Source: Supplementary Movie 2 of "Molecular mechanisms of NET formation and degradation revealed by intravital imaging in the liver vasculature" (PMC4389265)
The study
The authors inject methicillin-resistant Staphylococcus aureus (MRSA) into the bloodstream of mice and use spinning disk confocal intravital microscopy of the exposed liver, in anaesthetised animals, to study neutrophils, neutrophil extracellular traps and the state of the tissue.

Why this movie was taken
It sets an infected liver beside a healthy one. Two recordings play one after the other: part I, healthy uninfected liver; part II, liver of a mouse given MRSA 24 h before imaging. Green is the autofluorescence of hepatocytes; in healthy liver the dark spaces between hepatocyte columns are the sinusoids (small blood vessels). Magenta is AF750-anti-Ly-6G antibody, labelling neutrophils. Some frames carry on-screen text labels. Each part covers about 10 min; the red clock does not run continuously from one part to the other, and its zero point is not stated. The mouse strain is not given for this movie. Scale bar 20 µm.

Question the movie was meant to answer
What do the liver tissue and its neutrophils look like, and how do the neutrophils behave, in an uninfected mouse and in one infected 24 h earlier?

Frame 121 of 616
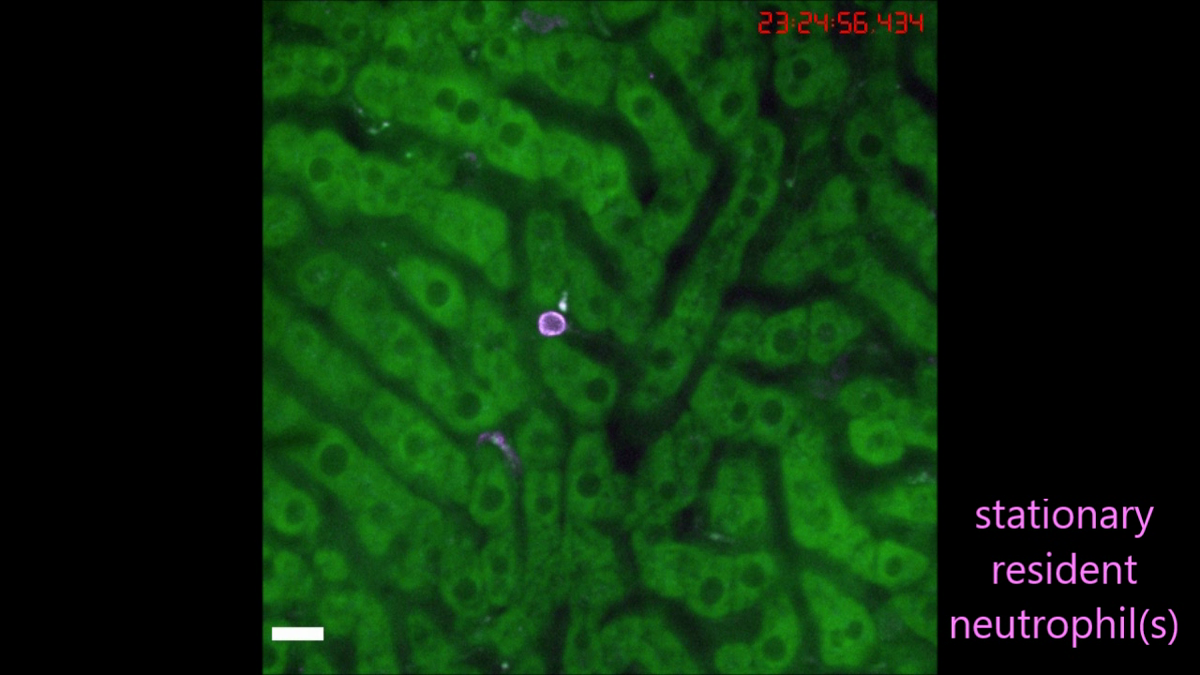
This is a resting liver, with hepatocytes arranged in plates and blood draining between them through sinusoids. The hepatocytes glow evenly with their own autofluorescence, probably largely from metabolic cofactors such as flavins. Their round nuclei stay dark, and some cells have two, which is normal for hepatocytes. The plates are continuous, and the sinusoids between them are clear, branching channels, several converging near the middle of the field, perhaps toward a collecting venule. Nothing here suggests dead tissue or blocked vessels.

Neutrophils are sparse. One round cell about 10 µm across carries anti-Ly-6G as a bright rim, as expected for a surface protein, and its rounded shape suggests it is not crawling. The authors' label calls such cells stationary and resident, though one frame cannot show that. A fainter curved profile lies along a sinusoid below it; it may be a neutrophil stretched in the vessel or partly out of focus, or a macrophage that has taken up antibody.

In other work, sinusoidal neutrophils patrol the liver in small numbers and, in infection, adhere, crawl and release NETs, whose proteases and histones can injure hepatocytes. This part sets the baseline for asking how 24 h of bloodstream MRSA changes neutrophil number, behaviour and tissue integrity.

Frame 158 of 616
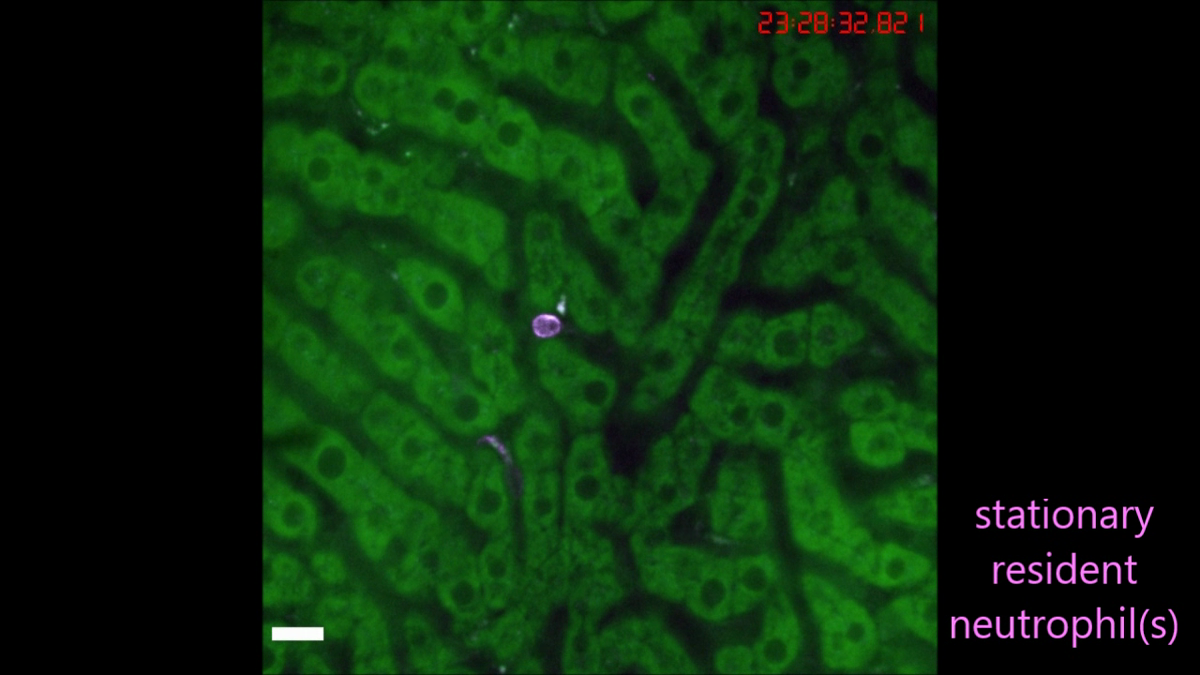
The round neutrophil is holding its place in the sinusoid, which supports the authors' "stationary" label for this cell. Over about 3.6 min by the clock, it shifts only about 2 µm relative to the hepatocytes beside it and turns slightly oval, without forming a leading edge. In other work, neutrophils crawling in sinusoids cover several micrometres per minute, so this one is probably adhering and making small shape adjustments. Blood flow has not carried it off, so something must hold it, either adhesion or a snug fit in the narrow vessel.

The curved Ly-6G-positive cell is not so still. Its rounded front slides about 8–9 µm down the sinusoid, roughly 2 µm/min, while its narrow, brighter rear stays almost in place, so the cell lengthens along the vessel. An advancing front and a lagging rear fit a slowly crawling neutrophil better than a fixed macrophage, although a small focus change could exaggerate the advance.

Fainter labelled cells near the field's edges fade in place as nearby hepatocyte nuclei sharpen, so they probably left the optical section rather than the vessel. The hepatocyte plates and open sinusoids remain intact, consistent with little inflammatory recruitment.

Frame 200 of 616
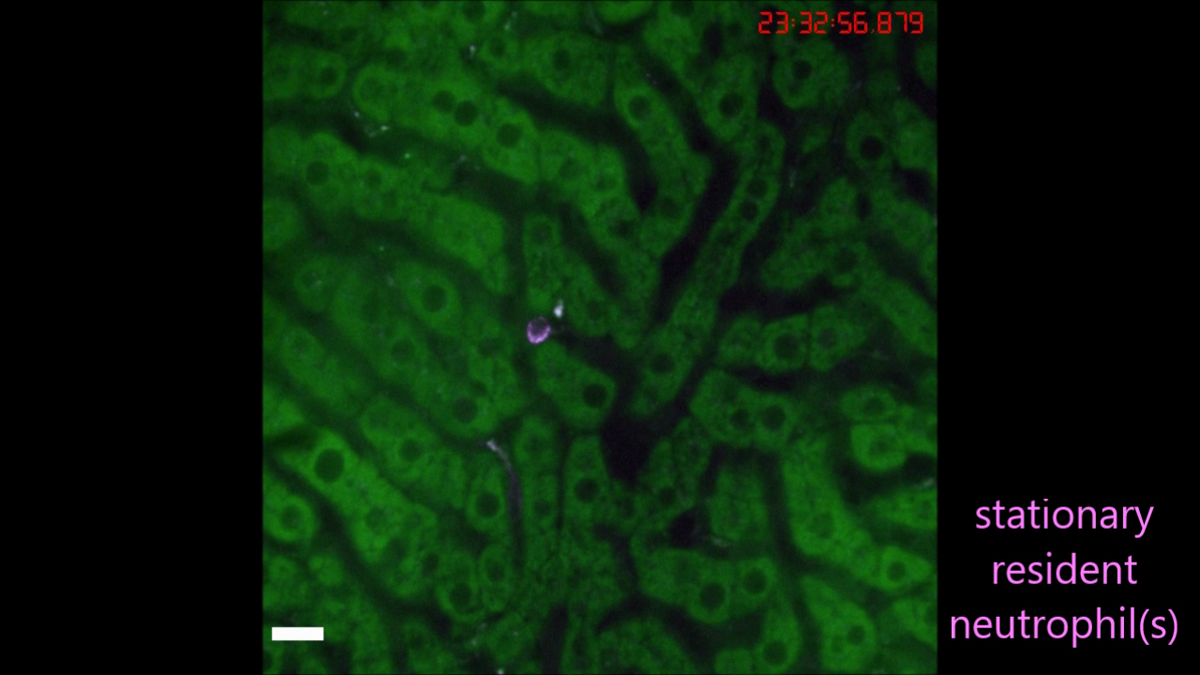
The round neutrophil is still lodged at the same bend of the sinusoid, barely creeping, while the curved cell keeps crawling. Over about 4.4 min by the clock the round cell shifts roughly 2–3 µm relative to the neighbouring hepatocytes, well under 1 µm per minute. It rounds up from its earlier oval, then by the end looks smaller, with an uneven, incomplete Ly-6G rim. The nearest clear hepatocyte nucleus keeps its contrast, so turning or cortical actin rearrangement in a tethered cell is plausible, though a small focus change could contribute. The surface label stays compact, with no spreading patch to suggest lysis, although NETs themselves are not labelled here.

The curved cell's front advances another 8 µm or so along its sinusoid, about 2 µm/min, and the cell thins as its rear barely follows. Steady movement in one direction along the lumen suggests slow intravascular crawling by a polarised neutrophil. No bright new neutrophil lodges nearby, and the hepatocyte plates and sinusoids stay intact, so the uninfected tissue shows no visible recruitment or injury.

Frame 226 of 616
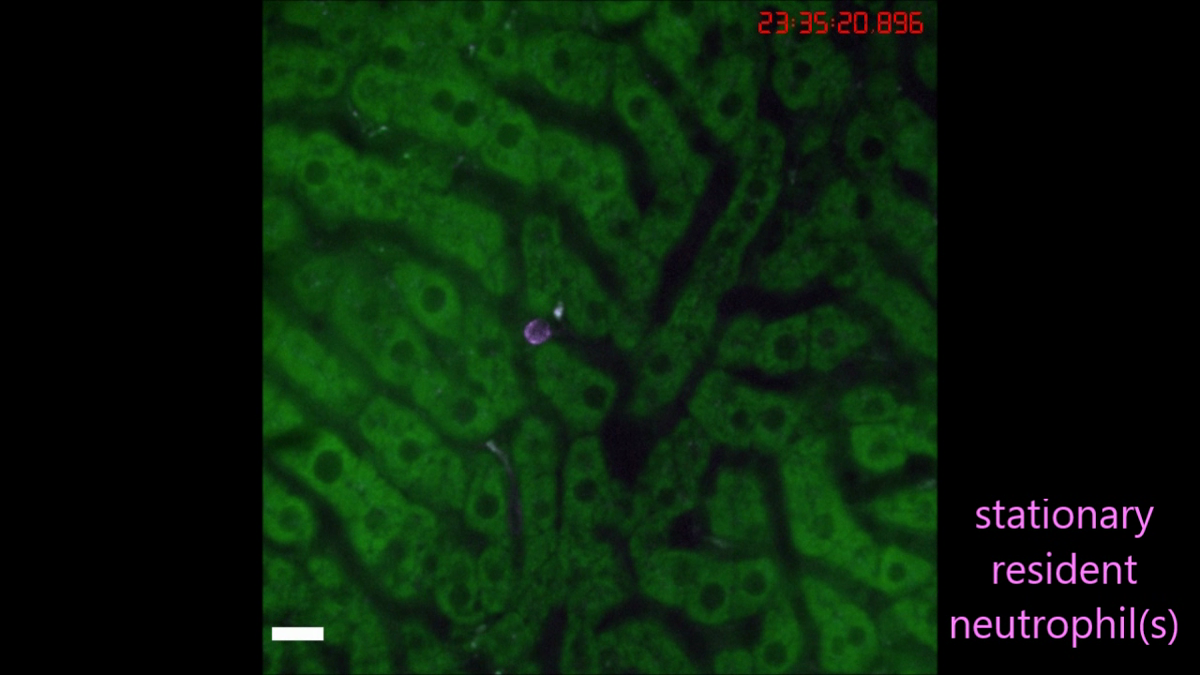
The round neutrophil stays anchored in its sinusoid, moving no more than about 1 µm relative to the adjoining hepatocytes in 2.4 min. With the earlier intervals, it has now kept this site for roughly 10 min, good support for "stationary", though "resident" implies a longer stay than the movie can test.

The cell is not inert. It gradually regains a rounder outline about 10 µm across, and its Ly-6G signal goes from a patchy rim to a more even disc, as if its upper or lower surface were now in the section. Neighbouring hepatocyte nuclei stay about equally sharp, so slight turning or cortical reshaping is plausible, though a small focus change could do the same. Recovery of a compact outline further argues against lysis.

The curved cell's front moves another 4–5 µm, making about 21 µm since the start at a steady 2 µm/min, so the healthy liver also contains a probable neutrophil that crawls slowly. The small body beside the round cell shines in both channels and is probably autofluorescent material or a label-laden macrophage. The hepatocyte plates remain intact, completing a quiet baseline.

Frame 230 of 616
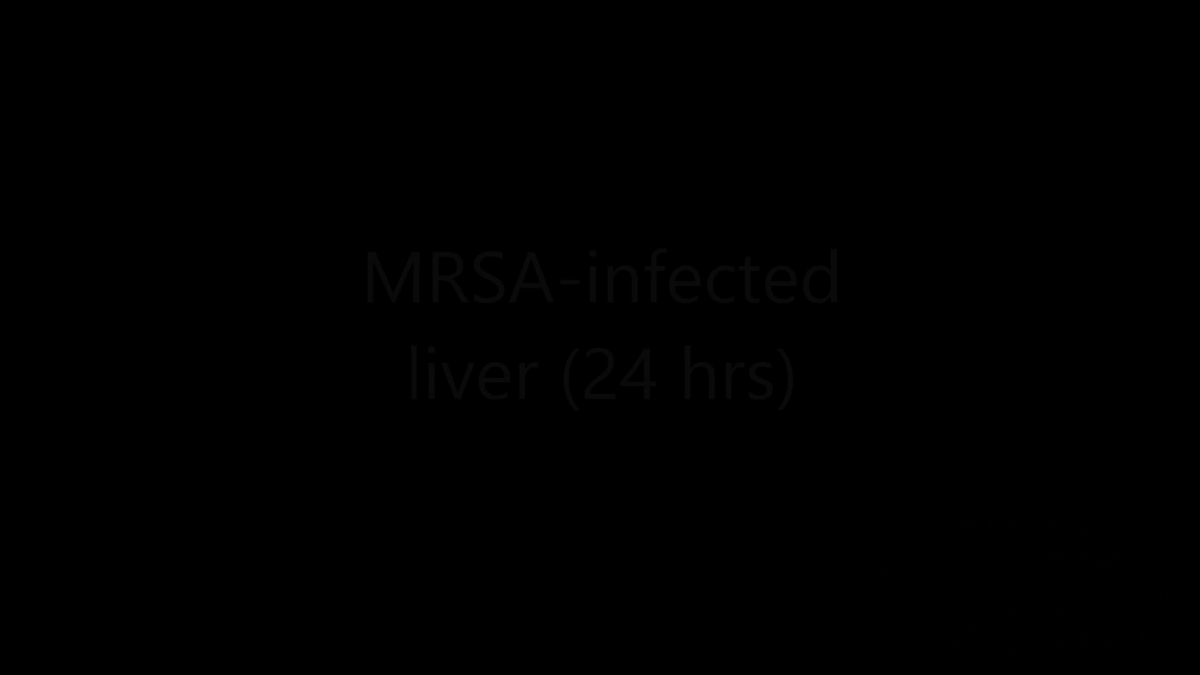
No tissue is visible here: the healthy recording has ended, and a title announces a liver from a mouse given MRSA 24 h earlier. The disappearance of hepatocytes and of the anchored neutrophil is a cut between recordings, not a biological event, and whatever comes next is a different tissue state rather than the same field changing.

The infection's first day therefore goes unseen. In other work, Kupffer cells in the sinusoids capture most blood-borne S. aureus within minutes, and neutrophils adhere in the sinusoids over the following hours and can release NETs. By 24 h, the liver could show persistent recruitment, injury from bacterial toxins or neutrophil proteases, or partial recovery. The baseline to test against is one round, nearly immobile neutrophil, a probable second that crawls at about 2 µm/min, evenly autofluorescent hepatocytes and open sinusoids. Lost hepatocyte autofluorescence would suggest damage, but Ly-6G and autofluorescence alone could not show that NETs caused it.

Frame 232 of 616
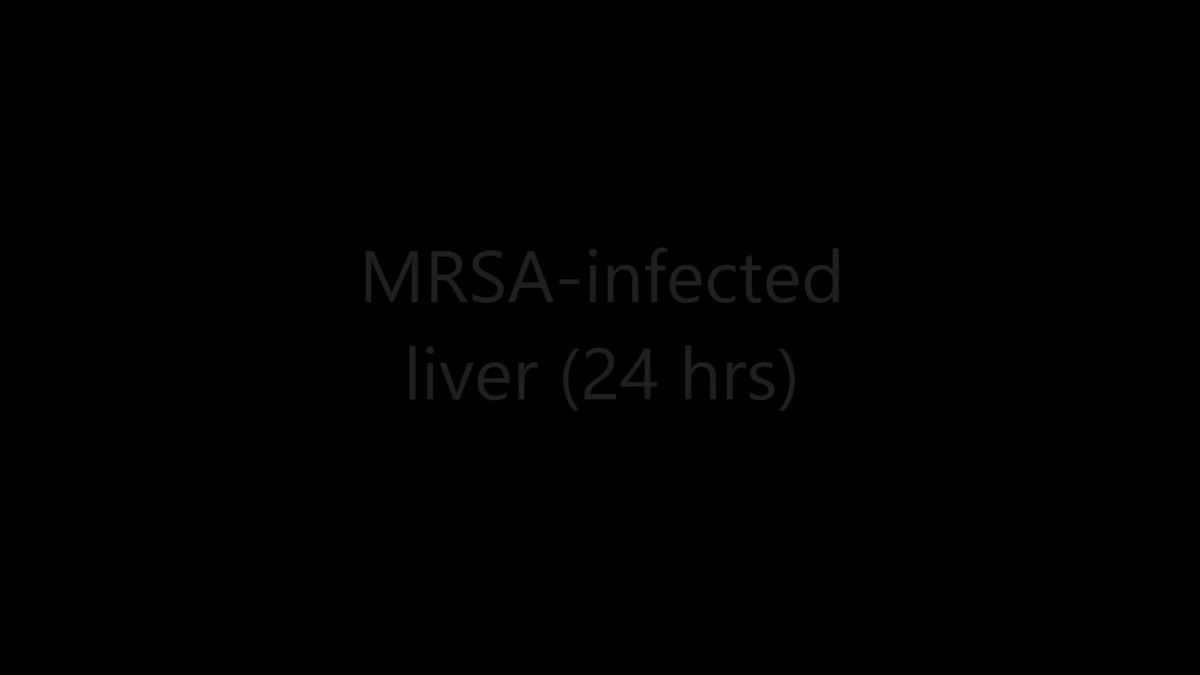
No liver tissue is in view yet: only the title for the infected recording brightens, so neither the hepatocytes nor the neutrophils can be said to have changed. The interval adds no evidence about the infection, and the comparison still rests on the quiet baseline, with its nearly immobile round neutrophil, slowly crawling curved cell and intact plates.

When the infected tissue appears, its neutrophils will already have had a day to respond, so their number and positions will reflect accumulated recruitment, retention and death, while only their movement during the recording can be followed directly. Because these are separate recordings, presumably from different mice, a difference between them would fit an effect of infection, but one field of each cannot by itself exclude variation between animals or between regions of the liver.

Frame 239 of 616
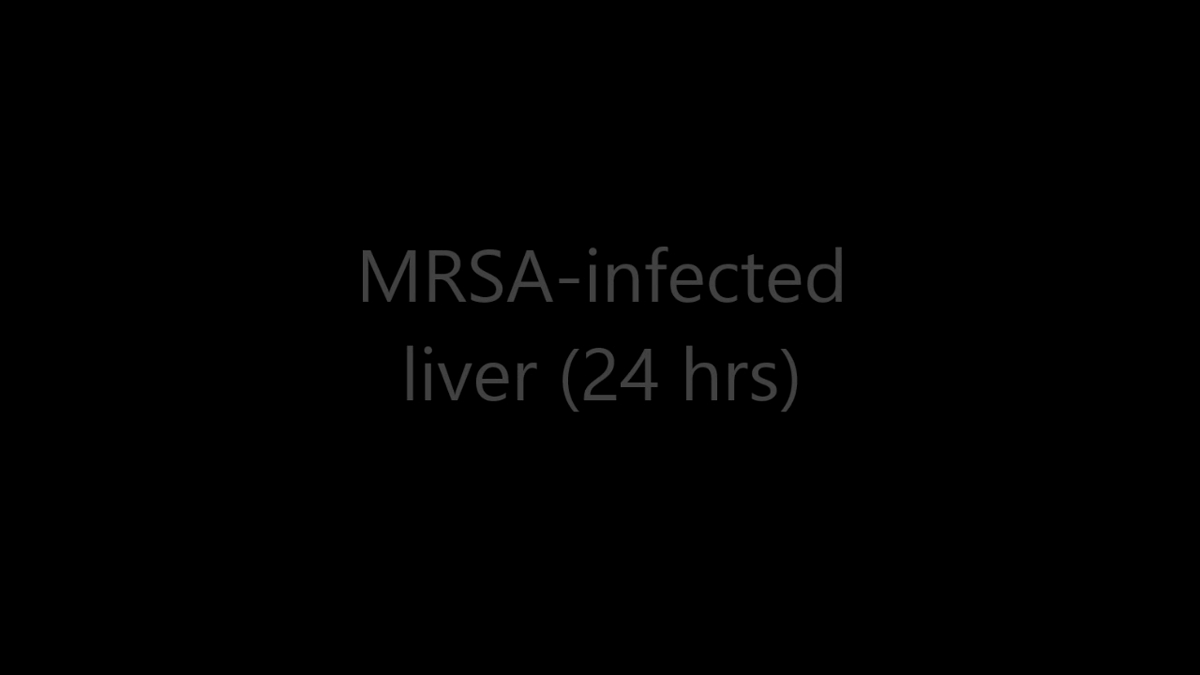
The infected liver is still out of view, with only its title showing, so neither hepatocytes nor neutrophils can be assessed and the comparison is unchanged from the last note.

When tissue appears, the most useful first reading will be where the neutrophils sit relative to the hepatocytes. Ly-6G-positive cells confined to open sinusoids would fit adhesion or patrolling within vessels, whereas clusters in areas that have lost hepatocyte autofluorescence would suggest recruitment to injured tissue. Even then, a dark area could be a larger vessel or tissue outside the focal plane as well as dead hepatocytes, so its shape and borders will matter.

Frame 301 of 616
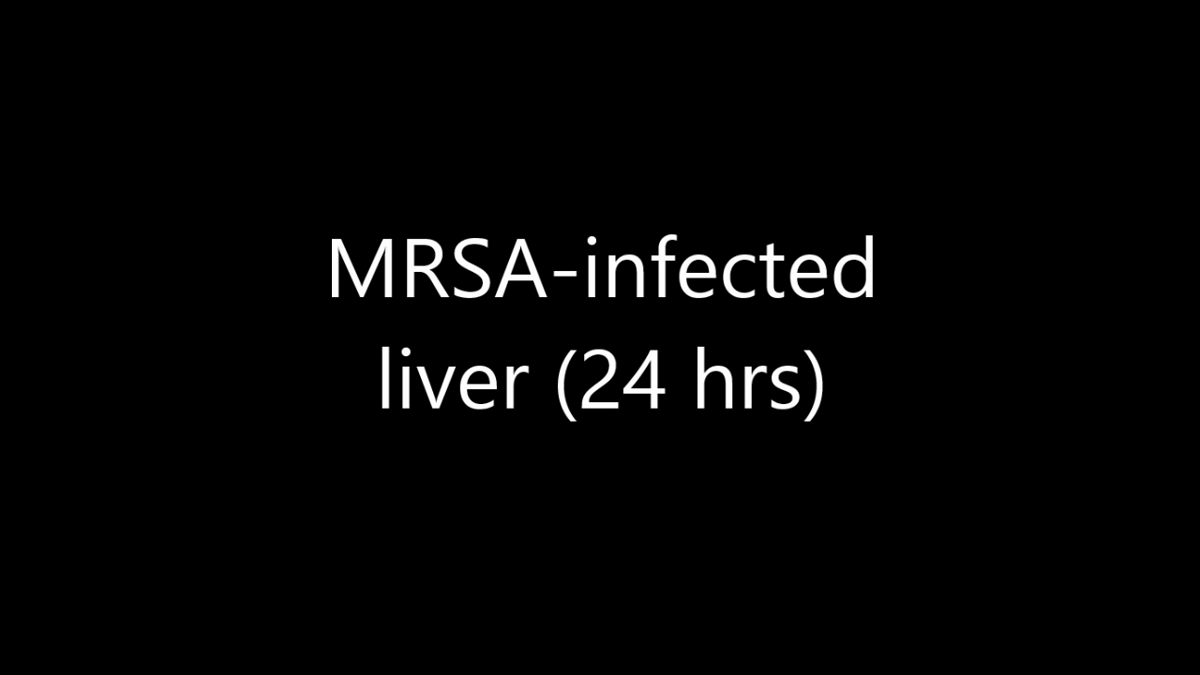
The infected liver has still not appeared; only its title is shown throughout, so neither hepatocytes nor neutrophils can be assessed, and the healthy baseline stands unchanged.

Movement will be the second thing to read once tissue appears. Neutrophils that stay as still as the round uninfected one would suggest firm retention; in endotoxaemic mice, blocking neutrophil CD44 from binding hyaluronan on the sinusoidal endothelium removed 50–70% of adherent cells [PMC4330908]. Neutrophils that crawl, probe or change shape faster than the 2 µm/min of the curved uninfected cell would instead suggest active responses to chemoattractants from bacteria, macrophages or injured cells. Ly-6G alone cannot identify which signal is acting, and an immobile cell could be adherent, trapped in a poorly perfused vessel or dying, so its shape and the state of the neighbouring hepatocytes will be needed to separate these.

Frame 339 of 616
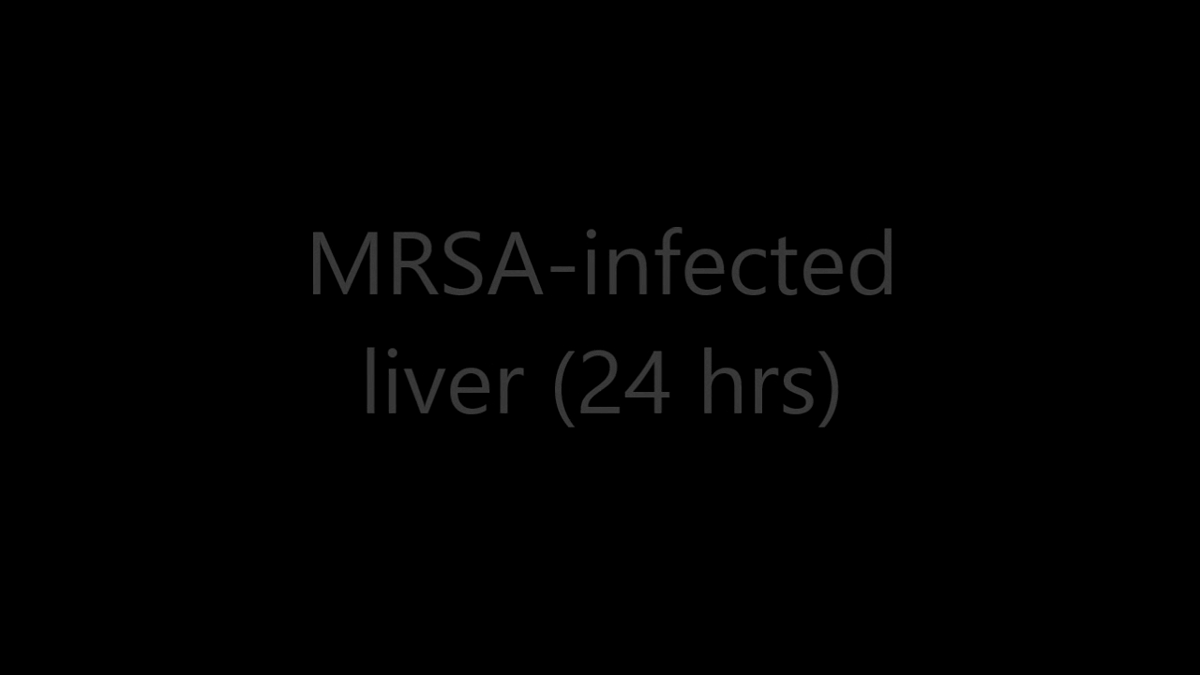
The infected liver is not yet visible: its title only fades, so the hepatocytes and neutrophils still cannot be assessed, and the interval adds nothing to the comparison with the quiet uninfected tissue.

One caution carries forward to the tissue itself. A hepatocyte's autofluorescence depends on its metabolic state as well as on its being alive and intact, so an even dimming could reflect altered flavin redox state or a different imaging depth, whereas sharp-edged loss across whole groups of cells, with plates interrupted and nuclei no longer outlined, would point more strongly to cell death. Neutrophil counts need similar care, because the antibody marks only Ly-6G that it can reach; cells in poorly perfused areas could be under-labelled, and antibody could also collect on debris or in macrophages.

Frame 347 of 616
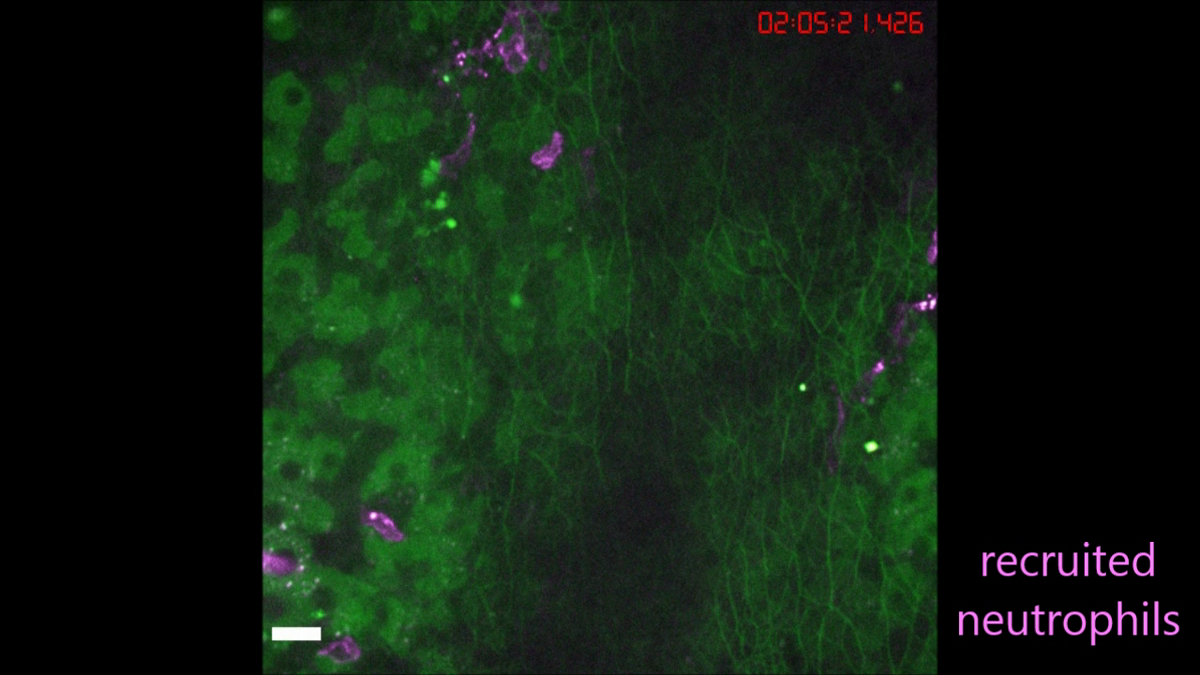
The infected liver now comes into view, and its hepatocyte plates are interrupted. Hepatocytes with dark nuclei persist on both sides, but a region roughly 150 µm wide between them has little cellular autofluorescence and is crossed by fine branching fibres. Such broad loss is unlike the narrow sinusoids of the uninfected field and would fit hepatocyte death. The fibres do not settle this: similar ones also pass across intact hepatocytes at both borders, so they could be collagen or elastin of the liver capsule, caught where the section grazes the surface. Necrosis is therefore possible but not proven.

Ly-6G-positive cells are more numerous than in the uninfected field, in keeping with the authors' "recruited" label, though their arrival was not recorded. Several lie along the borders of the poorly fluorescent region, others between surviving hepatocytes, probably in sinusoids. Many are elongated or irregular, suggesting activated, adherent or crawling cells, though one frame cannot show movement. Punctate label near the upper cluster may be neutrophil fragments or antibody taken up by macrophages; it does not identify NETs.

